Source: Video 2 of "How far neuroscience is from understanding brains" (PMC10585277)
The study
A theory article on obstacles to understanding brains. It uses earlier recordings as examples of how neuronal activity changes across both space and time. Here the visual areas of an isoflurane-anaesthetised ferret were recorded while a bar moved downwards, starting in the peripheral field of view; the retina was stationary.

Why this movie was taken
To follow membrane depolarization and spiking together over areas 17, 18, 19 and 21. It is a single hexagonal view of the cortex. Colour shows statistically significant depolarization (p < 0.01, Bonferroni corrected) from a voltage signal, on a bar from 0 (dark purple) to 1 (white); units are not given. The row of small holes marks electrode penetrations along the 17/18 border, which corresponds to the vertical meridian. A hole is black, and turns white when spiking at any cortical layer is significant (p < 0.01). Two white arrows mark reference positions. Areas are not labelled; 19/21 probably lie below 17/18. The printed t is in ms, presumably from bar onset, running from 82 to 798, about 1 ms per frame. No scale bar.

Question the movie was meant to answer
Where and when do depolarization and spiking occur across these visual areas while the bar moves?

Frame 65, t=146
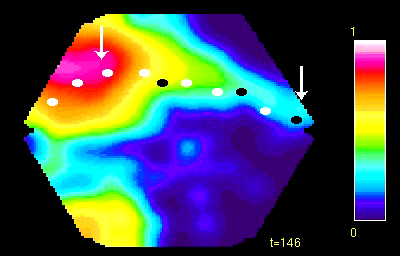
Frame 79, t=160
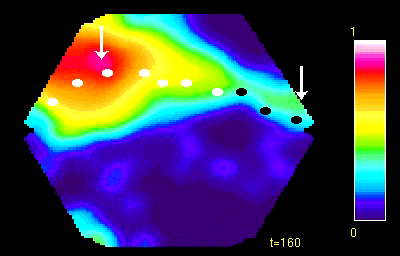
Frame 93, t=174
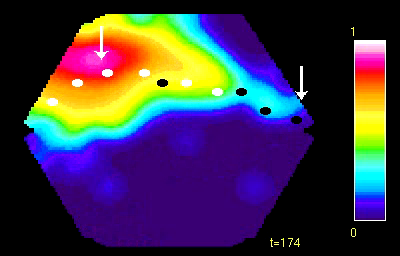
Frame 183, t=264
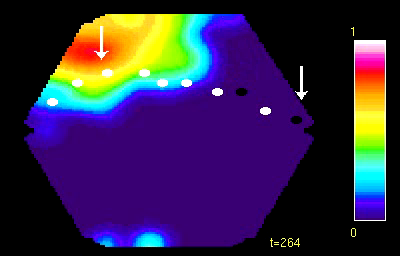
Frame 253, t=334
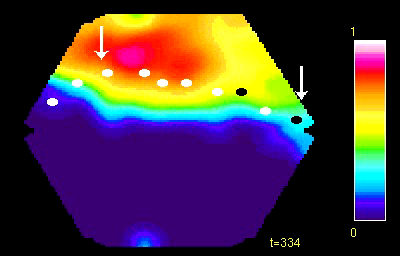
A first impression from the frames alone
One border site fires through about 640 ms while its surrounding depolarization comes, goes, returns and goes again. Seen: the seventh site starts by about 130 ms, is spiking in every sampled frame, and stops by about 770 ms. Over that time its surroundings are depolarized (142-204 ms), without significant depolarization (about 246-300 ms), depolarized (326-736 ms), then dark again. The sixth site likewise fires from about 114 to 744 ms. Inference: significant spiking here is not tied to the passage of the peak or to local upper-layer voltage. A deep-layer population might hold a sustained motion-period signal while upper layers fluctuate. The notes treat each mismatch as an event, but the uninterrupted firing across two voltage cycles stands out.

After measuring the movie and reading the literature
Brain site keeps firing through a voltage dip
One recording site in one ferret's visual cortex was marked as firing without a break for about 640 ms as a bar moved, including about 75 ms when the mapped surface voltage there fell below its strict detection limit; early deep-layer firing that merges with the bar's arrival, already described by the same laboratory, could explain it, but the movie cannot show layers or firing rates.

What cannot be tested comes first. The movie shows neither layers nor firing rates, and the dye is cut at a significance limit, so the cause of the mismatch is inferred. All counts are from one animal.

The observation holds for site 7. Its dot is on from 130 to 768 ms in every 2 ms frame. The dye beside it rises to about 0.4, lies below 0.1 at 238-312 ms, and peaks at 470 ms. Firing spans the gap at all five thresholds tried. Site 6 is not a second case: its gap lasts 8 ms.

It is not a rule. Of the four sites ahead of the bar whose voltage reads zero in mid-trial, 1 of 4 fires throughout; site 9 fires for 100 of 144 ms, site 10 for 30 of 156 and site 8 not at all. Site 1, behind the bar, also fires through a gap. The dip itself is graded: 0.48, 0.33, 0.15, 0.08 and 0.00 at sites 3 to 7, all firing at the minimum. Site 7 is thus the end of a series.

The proposed sustained motion-period signal is weakly supported. Firing at sites 1-7 ends in strict order of position (386 to 768 ms). Its link to local dye is looser than I first wrote: sites 1-2 stop about 100 ms before the dye goes, sites 6-7 about 40 ms after, and sites 8 and 10 are silent for 120 and 206 ms while depolarised.

The likeliest account is two known epochs that touch. Site 7's dye peak fits the centre of view (group mean 483 ms), and a brief pre-depolarisation with moderate layer 5/6 firing precedes the bar's response. At such sites significant deep-layer firing lasts 190-730 ms, upper-layer firing 300-530 ms. A dot is any layer at p<0.01; the dye is Bonferroni corrected. In Video 3 the dip is partial. Against this, site 7 starts at 130 ms, earlier than either group figure, the source names layers 3 and 5 for the early firing, and site 8 lacks early firing.

Layer hand-over (0.15) and true independence from voltage (0.1) remain open. A later paper says spikes and dye were not simultaneous; this is unverified for animal 410.

Figure 8B shows this recording at two instants, and the text notes mismatches in general; duration and gap are not reported. The nearest opened paper is PMC4987378. What is left is one site's unbroken dot over a gap of about 76 ms. Harvey 2009 is unread and may plot it. Interest is low.

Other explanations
1) Hand-over between layers, no sustained population: FOR, a dot means any layer, and layers 3 and 5 are named for the early firing. AGAINST, the group deep-layer epoch is continuous, though a group epoch need not hold for one site. 0.15; not testable here.
2) Sustained deep-layer firing truly independent of local voltage, lasting the motion period: FOR, unbroken at all five thresholds. AGAINST, only 1 of 4 sites ahead of the bar does it, and offsets at sites 1-7 follow position strictly, before the bar's 825 ms path ends if the speed in the later papers applies. The link of offset to local dye is loose, which is neutral: sites 1-2 stop 92-104 ms before the last dye, 3-5 stop 10-18 ms before, 6-7 stop 34-44 ms after. 0.1.
3) False positives or smoothing bridging the gap: FOR, sites 1, 5, 9 and 10 switch on and off, site 1 relights at 450-494 ms, a related paper smooths rates with sigma 10 ms. AGAINST, sites 2-7 never relight after their last offset. The false-positive rate cannot be measured because no pre-stimulus frames exist. 0.07.
4) Separate recordings of spikes and dye in different states: stated for a later paper on this preparation, not verified for animal 410. 0.03.

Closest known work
Nearest: PMC4987378 (passages opened). Same: laboratory, preparation, downward bar; firing at centre-of-view sites lasts 190-730 ms in deep layers against 300-530 ms in upper layers. Differs: group epochs by layer, not set beside a voltage gap. PMC3691547 (opened). Same: brief pre-depolarisation (170-205 ms) with moderate layer 5/6 firing ahead of the bar, then the peak. Differs: group mean MUA onset at the centre is 309 ms; no unbroken single site in the passages read. PMC5360108 (passages opened): early and late net excitations for approaching bars; spikes and dye not simultaneous. Left as new: one site's dot staying on through a sub-threshold dye gap of about 76 ms. Harvey et al. 2009 is unread and may plot it.

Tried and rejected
Missed off-frames: none in 2 ms steps. Spliced or repeated frames: none. Choice of dark threshold: five cuts tried, site 7 result unchanged. Site 6 as a second case: gap only 8 ms at the 0.1 cut, none at 0.05. A signal lasting the whole motion period: offsets ordered by position. My first claim that firing is tied to the dye at its end was narrowed: true within 10-44 ms at sites 3-7, not at 1-2, and sites 8 and 10 are silent for 120 and 206 ms while depolarised. Video 4 as control: not comparable. Wide-ring maxima in a check were contaminated by arrows and not used. The Video 3 trace is coarse: perspective surface, parts lost in shading.

